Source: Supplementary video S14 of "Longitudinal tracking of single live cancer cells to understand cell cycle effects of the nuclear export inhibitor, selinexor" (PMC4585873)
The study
The authors follow single human HT1080 fibrosarcoma cells by time-lapse microscopy to relate cell cycle stage to fate under drugs, mainly selinexor, which binds the nuclear export protein exportin-1 (XPO1).

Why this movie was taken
It is one of several single-cell examples from a non-synchronised culture treated with 1 µM selinexor. Cells stably express the FUCCI sensors, overlaid here on phase-contrast: red (mKO2-hCdt1) marks G1-phase; red plus green (yellow) marks early S-phase; green alone (mAG-hGeminin) marks later S-phase, G2-phase and mitosis, and is degraded at anaphase. Single panel, 160 by 160 pixels, with the representative cell in the centre of the field. One frame every 10 min, 285 frames; the printed clock runs from 0 h to about 47 h. Whether 0 h is exactly the time of drug addition is not stated. No scale bar is visible.

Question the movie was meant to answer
What happens over time to the FUCCI colour, the cell cycle and the fate of the central cell and its progeny in selinexor?

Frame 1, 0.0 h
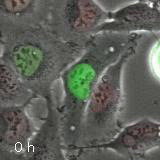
These human fibrosarcoma cells are growing asynchronously, and each nucleus reports its cell cycle stage through the activity of two ubiquitin ligases. SCF-Skp2 destroys the Cdt1 probe once S-phase is under way, and APC/C destroys the geminin probe from anaphase through G1, so the two accumulate in turn. Selinexor covalently blocks the cargo groove of exportin-1, which normally works with RanGTP to carry proteins bearing export signals out of the nucleus. In other work this traps regulators such as p53 and p21 there. The experiment asks whether a cell caught at a given stage still finishes its cycle, and what becomes of its daughters.

The central cell has already passed early S-phase: its nucleus is filled with hGeminin without visible hCdt1, and the cell remains flat and spread with an intact, smooth-edged nucleus, so it is in later S or G2 and not yet in mitosis. One neighbour holds less hGeminin and is perhaps earlier in S-phase, while several others carry weak hCdt1, consistent with G1. At the edge of the field, a rounded, refractile, hGeminin-positive cell is probably in mitosis. No drug effect can be judged from this single time point.

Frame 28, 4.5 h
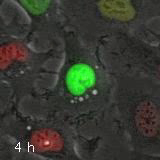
The central cell remains in late S or G2. Its hGeminin stays high and confined to an intact nucleus, and the cell is still flat, so APC/C remains off and mitosis has not begun. The nucleus has become more compact and rounded, with an indentation where refractile granules gather. This may be the centrosomal region, where dynein-driven transport collects vesicles. The brighter hGeminin probably reflects continued accumulation, though phase contrast dims as both probes brighten, so display scaling may contribute.

Selinexor has not imposed an immediate block at G1/S. One upper neighbour gains hGeminin while retaining hCdt1, which marks entry into early S, and another loses residual hCdt1 to become hGeminin-only, as SCF-Skp2 activity predicts. The other neighbours remain hCdt1-positive, in G1.

Mitotic exit also proceeds. The rounded hGeminin-positive cell at the edge of the field elongates at 0.3 h and is two cells by 0.5 h. One daughter is flat by 0.7 h with only faint hGeminin left, as expected once APC/C is active; its sister fades and spreads by about 1.2 h.

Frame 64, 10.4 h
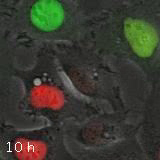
The central cell completes mitosis in selinexor, so the drug has not blocked this late-cycle cell from dividing. The nucleus is still distinct at 7.1 h, with hGeminin beginning to haze the cytoplasm. By 7.3 h the cell has rounded and hGeminin fills its body, showing that the nuclear envelope has broken down. It stays round and hGeminin-positive until 8.9 h, presumably while the spindle checkpoint restrains APC/C. It elongates at 9.1 h, hGeminin halves by 9.3 h as the cell divides, and almost none is left at 9.6 h, as expected once APC/C-Cdc20, then APC/C-Cdh1, degrade it. The upper daughter flattens first. By 9.6 h both have respread, with nuclei carrying faint hCdt1, the first sign of G1.

Rounding to elongation takes about 1.8 h, against 40 to 50 min in two control cells of this study, one with no drug listed and one given KPT-301, an inactive isomer of the related inhibitor KPT-185 (PMC5503625). Mitosis may therefore be slowed, perhaps through exportin-1's reported roles at centrosomes and in chromosome attachment (PMC5503625), though this is one cell.

The upper right neighbour gains hGeminin relative to hCdt1, advancing through early S. The left-hand neighbours remain hCdt1-positive, and their stronger signal suits a prolonged G1, although display scaling could add to it.

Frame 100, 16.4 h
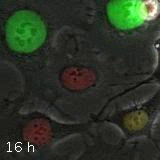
Both daughters settle into G1, and neither has started S-phase about 7 h after division. hCdt1 accumulates gradually in their nuclei with no detectable hGeminin, as expected while APC/C-Cdh1 keeps geminin low and SCF-Skp2 is not yet degrading the Cdt1 probe. Both cells are spread, with smooth nuclei and clear nucleolar gaps, confirming they survived mitosis as flat interphase cells. In two control cells of this study hGeminin starts to return roughly 4 to 5 h after division, so this G1 is already somewhat long. Nuclear trapping of p53 and p21 could be holding them here, though G1 length varies between cells.

Selinexor is not blocking G1/S in every cell. To the lower right of the central daughter, a neighbour changes from mainly hCdt1 to a mixed signal between 12.4 and 16.4 h, entering early S. The upper right neighbour loses its remaining hCdt1 and brightens in hGeminin, so it is now in later S or G2.

A refractile, hCdt1-positive body abuts that nucleus at 16.4 h. Mitotic cells should carry hGeminin, so this is perhaps a dying cell, but one view cannot settle it.

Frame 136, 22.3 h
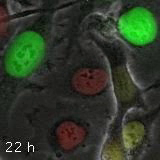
The central daughter remains in G1 about 13 h after division. Its nucleus stays hCdt1-positive without detectable hGeminin, and the cell is flat, motile and healthy-looking. Its sister, in view since division, behaves the same way. This G1 is now more than twice as long as in two control cells of this study, where hGeminin returned about 4 to 5 h after division, so a G1 arrest or long delay, perhaps through nuclear p53 and p21, is more plausible.

Neighbours still enter S-phase. One elongated cell migrates alongside the daughter and gains hGeminin relative to hCdt1, but the lower right cell still carries both probes after 6 h, which hints at slow S-phase progress. Both large hGeminin-only nuclei remain intact, so these cells stay in late S or G2 without entering mitosis.

The refractile hCdt1-positive body is a loosely attached round cell that drifts over the others. Its bright rim dulls at 18.9 h, it is gone by 19.0 h, and granular debris then lies nearby. It is probably dying, but its death is not clearly captured.

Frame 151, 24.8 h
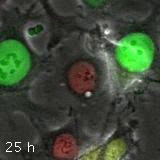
The central daughter is still waiting in G1, now about 15 h after division, which adds weight to a G1 arrest or long delay in selinexor. Its nucleus keeps hCdt1 without detectable hGeminin, so it has not started S-phase. The cell stays flat, with active lamellae and clear nucleoli, so the wait has not led to death. Its probable sister, partly out of view for about 20 min near 24.2 h, matches it.

The S-phase neighbours move slowly. The elongated cell slides beneath or against the upper right cell as its weak signal shifts from mixed toward hGeminin, suggesting progress out of early S. The lower right cell still holds both probes at least 8 h after entering early S, strengthening the case for slow replication. The upper right nucleus has also been hGeminin-only for over 8 h and remains intact, so S or G2 is probably prolonged.

A refractile hGeminin-positive cell sits against the left-hand hGeminin cell at 24.3 h. A small fragment with two compact, phase-dark, weakly hGeminin-positive lobes is present by 24.7 h, and may have come from it. Its small size favours a dying fragment over mitosis.

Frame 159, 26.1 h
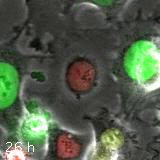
The central daughter remains in G1 about 16 h after division. Its nucleus holds hCdt1 without detectable hGeminin, and its broad lamella keeps reshaping, so the arrest or long delay leaves cell movement intact.

Beside it, the elongated hGeminin-positive cell appears to climb onto the upper right cell and bunch up. A compact hGeminin-rich nucleus with a refractile margin now overlaps the larger one, where nucleolar gaps persist until at least 25.7 h. The brighter signal there therefore probably reflects two overlapping interphase cells rather than mitotic entry. The lower right cells still carry both probes, so slow S-phase progress remains plausible.

The two-lobed fragment keeps its compact form as it touches the left-hand hGeminin cell at about 25.0 to 25.2 h, then lies between that cell and the central daughter, in or on the daughter's lamella. This favours dying debris over mitosis. A granular body without clear FUCCI signal also crosses the central cell. A ragged hGeminin-positive cell arrives within about 10 min, near a refractile hCdt1-positive one. They are probably loosely attached or dying, but mitosis cannot be excluded for the hGeminin-positive cell.

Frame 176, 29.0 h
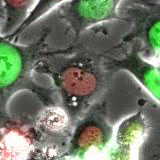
The central daughter stays in G1 about 20 h after division, so its arrest or long delay persists. Its nucleus still holds hCdt1 without detectable hGeminin, while its margin keeps reshaping. It has probably engulfed the two-lobed fragment. The fragment lies in a pale area at the daughter's edge, touches the nucleus by about 28.5 h, and then stays beside it within darker, granular cytoplasm. That suits an apoptotic body in a phagosome drawn inward by dynein, although lying on top of or under the cell is possible. Phase-bright granules, perhaps lipid droplets or endolysosomes, also gather around the nucleus.

Two separate, intact hGeminin nuclei now lie to the right, supporting overlap rather than mitosis. The lower right cell keeps both probes at least 12 h after entering early S, against about 2 h in two control cells of this study. This fits reports that selinexor at least doubles S-phase length in HT1080 cells (PMC5503625). The probable sister looks more mixed at 29.0 h, but glow from an abutting ragged hGeminin cell may explain this, so S-phase entry is unproven. A strongly hCdt1-positive cell migrates past, still in G1.

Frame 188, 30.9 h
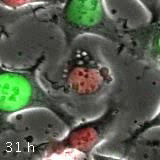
The central daughter still waits in G1, now more than 21 h after division: its nucleus keeps hCdt1 without turning on hGeminin. The small hGeminin-positive patch at the nuclear edge is probably the engulfed fragment overlapping it. Phase-bright vesicles enlarge or cluster on one side of the nucleus, perhaps endolysosomes digesting debris or lipid droplets, while the lamellae keep reshaping, so the cell remains active.

The probable sister also stays in G1. Its mixed signal becomes clearly hCdt1-only by 30.3 to 30.9 h as the ragged hGeminin cell leaves, which supports glow rather than S-phase entry.

Round, refractile hCdt1-positive bodies appear in a new place in almost every frame from 29.5 to 30.3 h, one of them briefly over the daughter's own nucleus. Such brief contact and lack of hGeminin suit detached, probably dead cells rather than mitosis. Small dark bodies, probably apoptotic debris, reach the daughter's nucleus by 30.8 h, but whether they are engulfed or on its surface is unclear. The large left-hand hGeminin nucleus remains intact, still without mitotic entry.

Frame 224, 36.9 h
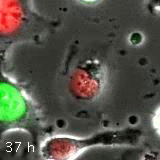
The central daughter still has not left G1, now almost 28 h after division. Its nucleus keeps hCdt1 without filling with hGeminin, so the case for a durable arrest strengthens, probably p53/p21-linked, though this movie cannot show the mechanism.

Its cytoplasm is changing. The perinuclear vesicles give way to one large refractile body by 32.9 h, then small ones again, lying all round the nucleus at 35.9 h; fusion, release and movement are all possible. By 36.9 h a dark, weakly hGeminin-tinged mass notches the nucleus, perhaps engulfed debris. Neighbouring cells have thinned out, leaving much of the surroundings looking like bare substrate, and the daughter's own margin becomes indistinct, so it has either spread very thin or drawn in. The nucleus is not fragmented, so death is not evident.

Two refractile bodies beside it at 33.9 h have drifted away over the next half hour, suggesting loosely attached dead cells. The lower hCdt1-positive cell is the probable sister. A refractile hCdt1-positive cell lies against it at 31.6 to 32.0 h and then leaves, while the sister stays attached, extends a long process and remains in G1. The left-hand hGeminin cell still does not enter mitosis.

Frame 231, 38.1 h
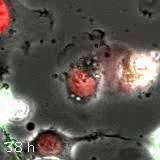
The central daughter holds in G1, now nearly 29 h after division. Its nucleus keeps hCdt1 without filling with hGeminin, so the arrest looks durable and is not yet leading to death. Thin, wavy dark folds form, move and vanish well away from the nucleus. They are probably actin-driven membrane ruffles, which would make the cell very thin and widely spread rather than drawn in. The dark mass notching its nucleus loosens into granules and bright vesicles, which suits endolysosomal digestion of engulfed debris.

The left-hand hGeminin cell finally changes state after about 23 h as a flat, hGeminin-only cell; this stage lasts roughly 8 to 9 h in two control cells of this study. It is still flat at 37.1 h, pulls in its margin behind a bright rim at 37.2 to 37.3 h, and by 37.5 h is a lobed, refractile, hGeminin-positive body with weakly hGeminin-positive strands below. Rounding in place favours an attached cell. The lobed outline suggests blebbing and death, though mitotic rounding or an overlapping loose cell remains possible.

A round hGeminin-positive cell shifts about a cell's width every 10 min, and a refractile hCdt1-positive one arrives abruptly at 38.1 h, so both are probably detached. The lower neighbour stays in G1 while its process thins to a thread.

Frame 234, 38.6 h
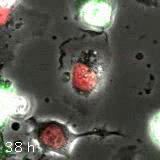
The central daughter remains in G1 more than 29 h after division, with hCdt1 in an intact nucleus and no nuclear hGeminin, but its edge stays highly active. Ruffles switch sides within 10 min: folds lie on opposite sides of the nucleus at 38.2 h, then form an arc that by 38.6 h runs around one end of the cell. Rac- and Arp2/3-driven actin probably powers them. If the arc traces the cell margin, the lamella is more modest than I suggested, and much of the smooth area beyond is bare substrate. A small hGeminin-tinged body persists beside the nucleus, perhaps engulfed debris.

The refractile hCdt1-positive cell is gone within 10 min, and an equally abrupt hGeminin-positive round cell appears at 38.6 h, which suits detached cells. The left-hand hGeminin-positive body instead stays put without dividing, favouring an attached cell, either mitotic or dying. The lower neighbour remains in G1 as its thin process shortens slightly.

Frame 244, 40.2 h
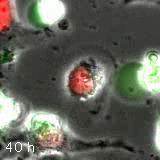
The central daughter remains in G1 almost 31 h after division: hCdt1 fills an intact nucleus and hGeminin stays absent from it, so the durable arrest still has not led to death. Its edge is not quiet. Folds form above the nucleus, at one flank by 39.1 h, below it at 39.2 h, above again at 39.4 h, then below at 39.7 to 40.1 h, so actin-driven protrusion switches sides rather than travelling round the margin. The cell body contracts for a while: a bright halo closes around it and the nuclear outline is about a quarter smaller at 39 h than at 38 h, as in a cell that has drawn in and thickened. The hGeminin-tinged body beside it fades to a pale ring and is gone by 39.7 h, through digestion, movement or detachment.

A round hGeminin-positive cell stays against the daughter from about 38.7 to 39.2 h, and probably the same one settles on the lower neighbour by 39.4 h. That neighbour's mixed signal therefore reflects overlap, not S-phase entry. Other round cells carry a smooth blister beside their refractile body from 39.6 h, and hGeminin fills it. The probe has probably leaked from nucleus into a swollen membrane, as in dying cells rather than mitotic ones. The left-hand hGeminin-positive body still does not divide.

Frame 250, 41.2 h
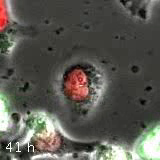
The central daughter still holds in G1, now almost 32 h after division. Its intact nucleus keeps hCdt1 and no hGeminin fills it, so neither S-phase entry nor death is evident. Its edge goes through another bout of ruffling: a dark, wavy fold beside the upper flank at 40.5 h lies along the side as an arc by 40.9 h, gives way to a faint, wider rim at 41.0 h, and is gone 10 min later. This suits a brief actin-driven protrusion that spreads and then flattens or withdraws. The bright halo around the cell body softens, its perinuclear granules spread out and its nuclear outline partly widens again, so the cell has probably flattened somewhat.

The round hGeminin-positive cells come and go within one or two frames, so they are drifting and detached, and one with a mixed signal touches the daughter only at 41.0 h. Two of them at 40.4 h still carry an hGeminin-filled blister with its own smooth outline, which again favours leaky, dying cells. The hGeminin-positive cell on the lower neighbour stays put but becomes ragged, perhaps dying; the neighbour beneath remains hCdt1-positive. The left-hand hGeminin-positive body shows no division.

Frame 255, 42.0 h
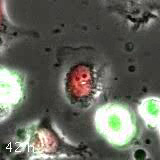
The central daughter still holds in G1, now more than 32 h after division: hCdt1 fills its intact nucleus, with clear nucleolar gaps and no hGeminin. Ruffling again shifts around its margin, with folds below the nucleus at 41.4 h, along one flank at 41.5 h, then above it from 41.7 h, widening into a line by 42.0 h. Such persistent, probably actin-driven protrusion argues for a living arrested cell.

Around it, death is easier to recognise. A loose granular remnant passes at 41.4 h, and two swollen cells appear for single frames. In one, at 41.9 h, hCdt1 fills a smooth blister, so the probe has probably escaped the nucleus while the plasma membrane still retains it. This suggests late apoptosis with secondary necrosis. Round hGeminin-positive cells keep shifting without dividing, so they are probably detached, though dead and mitotic cells remain hard to separate. The left-hand hGeminin-positive body also shifts without dividing, so it is less firmly anchored than I suggested.

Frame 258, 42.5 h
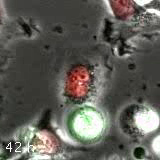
The central daughter still holds in G1, now about 33 h after division: hCdt1 fills its intact nucleus, clear nucleolar gaps remain, and no hGeminin appears there. Its ruffle travels around the margin, lying above the nucleus at 42.0 h, tilting by 42.4 h and reaching the upper right flank by 42.5 h, so actin remodelling continues in the arrested cell. The bright vesicles beside the nucleus become less prominent, perhaps as they disperse.

An hCdt1-positive cell crawls in from the upper right. Thick, dark ruffles lead and its nucleus follows, showing again that G1 cells can migrate in the drug.

A swollen hGeminin-positive round cell shifts against the daughter. Weak hGeminin fills a smooth crescent around its refractile mass, suggesting probe leakage into a blister, although movement between exposures could contribute. Another cell at 42.5 h has a granular blister with little FUCCI signal, as in secondary necrosis. The left-hand hGeminin-positive body is gone by 42.4 h without a visible division, so it was probably detached, whether dead or mitotic.

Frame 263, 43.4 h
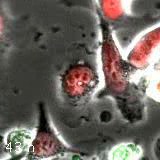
The central daughter still holds in G1, now about 34 h after division. hCdt1 fills its intact nucleus around clear nucleolar gaps, without nuclear hGeminin. Folds continue to form above and below the cell body, so its margin remains active. The nucleus becomes rounder as the neighbour arrives, perhaps through altered cytoskeletal tension, while bright vesicles reappear at its edge.

That hCdt1-positive neighbour crawls down the daughter's flank. Its dark, ruffled front advances first, the nucleus follows by about its own length, and a tapered rear trails behind. The nucleus is still advancing at nearly the same pace at 43.4 h. Actin-driven protrusion and myosin-driven rear contraction probably power this migration, which does not require S-phase entry. More hCdt1-positive cells enter behind it.

The blistered cell keeps its two-part form as its blister changes sides, suggesting a dead cell tumbling freely. A granular, FUCCI-negative remnant appears only at 42.9 h. The lower neighbour becomes clearly hCdt1-positive as the ragged hGeminin cell separates from it, confirming overlap rather than S-phase entry.

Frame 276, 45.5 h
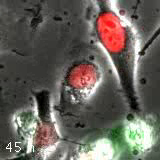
The central daughter still holds in G1, now about 36 h after division: hCdt1 fills an intact nucleus with nucleolar gaps and no hGeminin. Its interior is reorganising, though. Bright vesicles scattered around the nucleus gather on its lower side from about 44.4 h, forming a dense cluster by 45.5 h beside an oval nucleus. Dynein-driven transport of endolysosomes or lipid droplets toward the centrosome could do this. Ruffles still shift around the margin.

The G1 neighbours remain motile but change direction. The weakly hCdt1-positive cell that crawled down the daughter's flank narrows its front at 43.7 h, then its nucleus backs up and has left by 45.5 h. A strongly hCdt1-positive cell takes its place; its nucleus descends until about 44.8 h, then also retreats while its long process remains. Contact with crowded neighbours may be repolarising both. Stronger hCdt1 could reflect longer G1 or higher sensor expression.

The lower hCdt1-positive neighbour instead thickens and flares its process from 44.4 h, and its nucleus follows toward the daughter.

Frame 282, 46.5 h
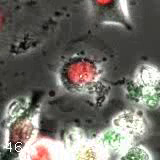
The central daughter still holds in G1, now about 37 h after division: hCdt1 fills its intact nucleus and hGeminin stays out of it. The vesicle cluster below the nucleus loosens by 46.2 h, so that gathering was transient. A ruffle forms along the left flank at 45.8 to 46.0 h, appears above the cell at 46.2 h, then widens into an arc and fades, as if a thin lamella spreads and flattens. The granular mass at its lower flank at 46.5 h may be debris or its own vesicles.

The strongly hCdt1-positive neighbour pulls in its long process within 10 min, leaving a blunt, bright edge, and its nucleus withdraws steadily. The process had therefore become a trailing tail, probably released by adhesion failure and myosin contraction. The lower neighbour also turns away as its process narrows.

A swollen cell with weak hCdt1 throughout its body touches the daughter at 45.8 h and is gone by 46.2 h, suggesting a dead, leaky cell. More round cells collect below, consistent with accumulating death.

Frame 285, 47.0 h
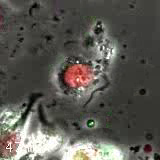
The central daughter still holds in G1, now nearly 38 h after division, longer than two whole cell cycles of about 15 h in control cells of this study. hCdt1 fills its intact nucleus around clear nucleolar gaps, hGeminin stays out, and death is not evident. The movie therefore supports a durable G1 arrest after a completed mitosis, though not its mechanism. Its edge stays active: a wavy fold appears at the lower right flank at 46.8 h and lengthens by 47.0 h, as actin-driven ruffling would.

The lower neighbour, which is probably the sister, also ends the movie hCdt1-positive, attached and without nuclear hGeminin, so both products of the division seem to share one fate. Its process now shows two dark edges with a paler sheet between them, so it is probably protruding again.

The granular mass on the daughter's lower flank is gone by 46.7 h, favouring loose debris over its own vesicles. A blebbed, hGeminin-positive clump touches the daughter only at 46.8 h, and a granular strand lies there at 47.0 h, either left behind or newly arrived. A small hGeminin-positive sphere drifts slowly below, probably an apoptotic body. The strongly hCdt1-positive neighbour finishes withdrawing.

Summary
FUCCI probes follow the destruction that drives the cell cycle: SCF-Skp2 removes hCdt1 as S-phase proceeds, and APC/C removes hGeminin from anaphase through G1. Selinexor blocks exportin-1, which in other work traps p53 and other tumour suppressors in the nucleus. The central cell starts in late S or G2 (0 h, hGeminin only), rounds by 7.3 h, elongates at 9.1 h and loses hGeminin by 9.6 h. This mitosis takes about 1.8 h, against 40 to 50 min in two control cells. The followed daughter respreads, accumulates hCdt1 and stays in G1 until 47.0 h, nearly 38 h after division. Its nucleus remains intact and its edge keeps ruffling, so it is arrested or greatly delayed but alive. Its sister does the same as far as it can be followed. From about 29 h, bright vesicles and granules become prominent around the daughter's nucleus.

Neighbours respond differently. One divides at 0.5 h, some enter S-phase, some hold hGeminin for many hours without visible mitosis, and others remain motile in G1. Loose round cells and debris appear from about 26 h, and leaky, blistered cells after about 39 h, consistent with accumulating death.

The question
The movie answers the question clearly for the central cell and one daughter, and probably for the other. A cell in late S or G2 (0 h) completed mitosis (7.3 to 9.3 h), and its daughter showed hCdt1 without nuclear hGeminin at 24.8, 38.1, 42.0 and 47.0 h. Its fate by the end is survival in G1, with no S-phase entry or evident death. The sister can be followed to 47.0 h, apart from about 20 min partly out of view near 24.2 h; it too stays in G1, its mixed signals at 29 h and 39 to 43 h coming from cells lying against or over it. In the study's control cells, one with no drug listed and one given inactive KPT-301 (PMC5503625), hGeminin returns about 4 to 5 h after division and a whole cycle takes about 15 h, so this G1 is far too long to be ordinary. The movie cannot show whether the arrest is permanent or whether p53 or p21 causes it.

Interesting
1. Some neighbours probably stall in S or G2. One cell keeps both probes for at least 12 h (16.4 to 29.0 h), against about 2 h in controls. The left-hand nucleus stays hGeminin-only for about 23 h, against 8 to 9 h, then rounds at 37.5 h without dividing. Other work reports at least doubled S-phase and DNA damage in selinexor-treated HT1080 cells (PMC5503625). Confidence is moderate to high for slowing, low for the cause; EdU pulses, a PCNA reporter and γH2AX staining would test it.

2. The arrested daughter may engulf a dying neighbour. A two-lobed, hGeminin-tinged fragment (24.7 h) comes to lie beside its nucleus by 28.5 h, and granules and vesicles are prominent there by 38.1 h. A cell arrested in G1 by a CDK4/6 inhibitor in this study also gathers granules beside its nucleus, so they may belong to the arrest rather than to digestion. Confidence is low to moderate; confocal z-stacks, LysoTracker, lipid dyes and senescence markers would help.

3. Death may favour cells in S or G2. Many loose round cells carry hGeminin (42.0 h), and several leak it into smooth blisters (40.2 h), which favours death over mitosis. Some carry hCdt1, however, and loose cells drift in from outside the field, so their history is unknown. Other work found more deaths after damage acquired in G1 (PMC5503625). Confidence is low; lineage tracking with a caspase reporter, a membrane-integrity dye and a chromatin marker could show the stage at death.

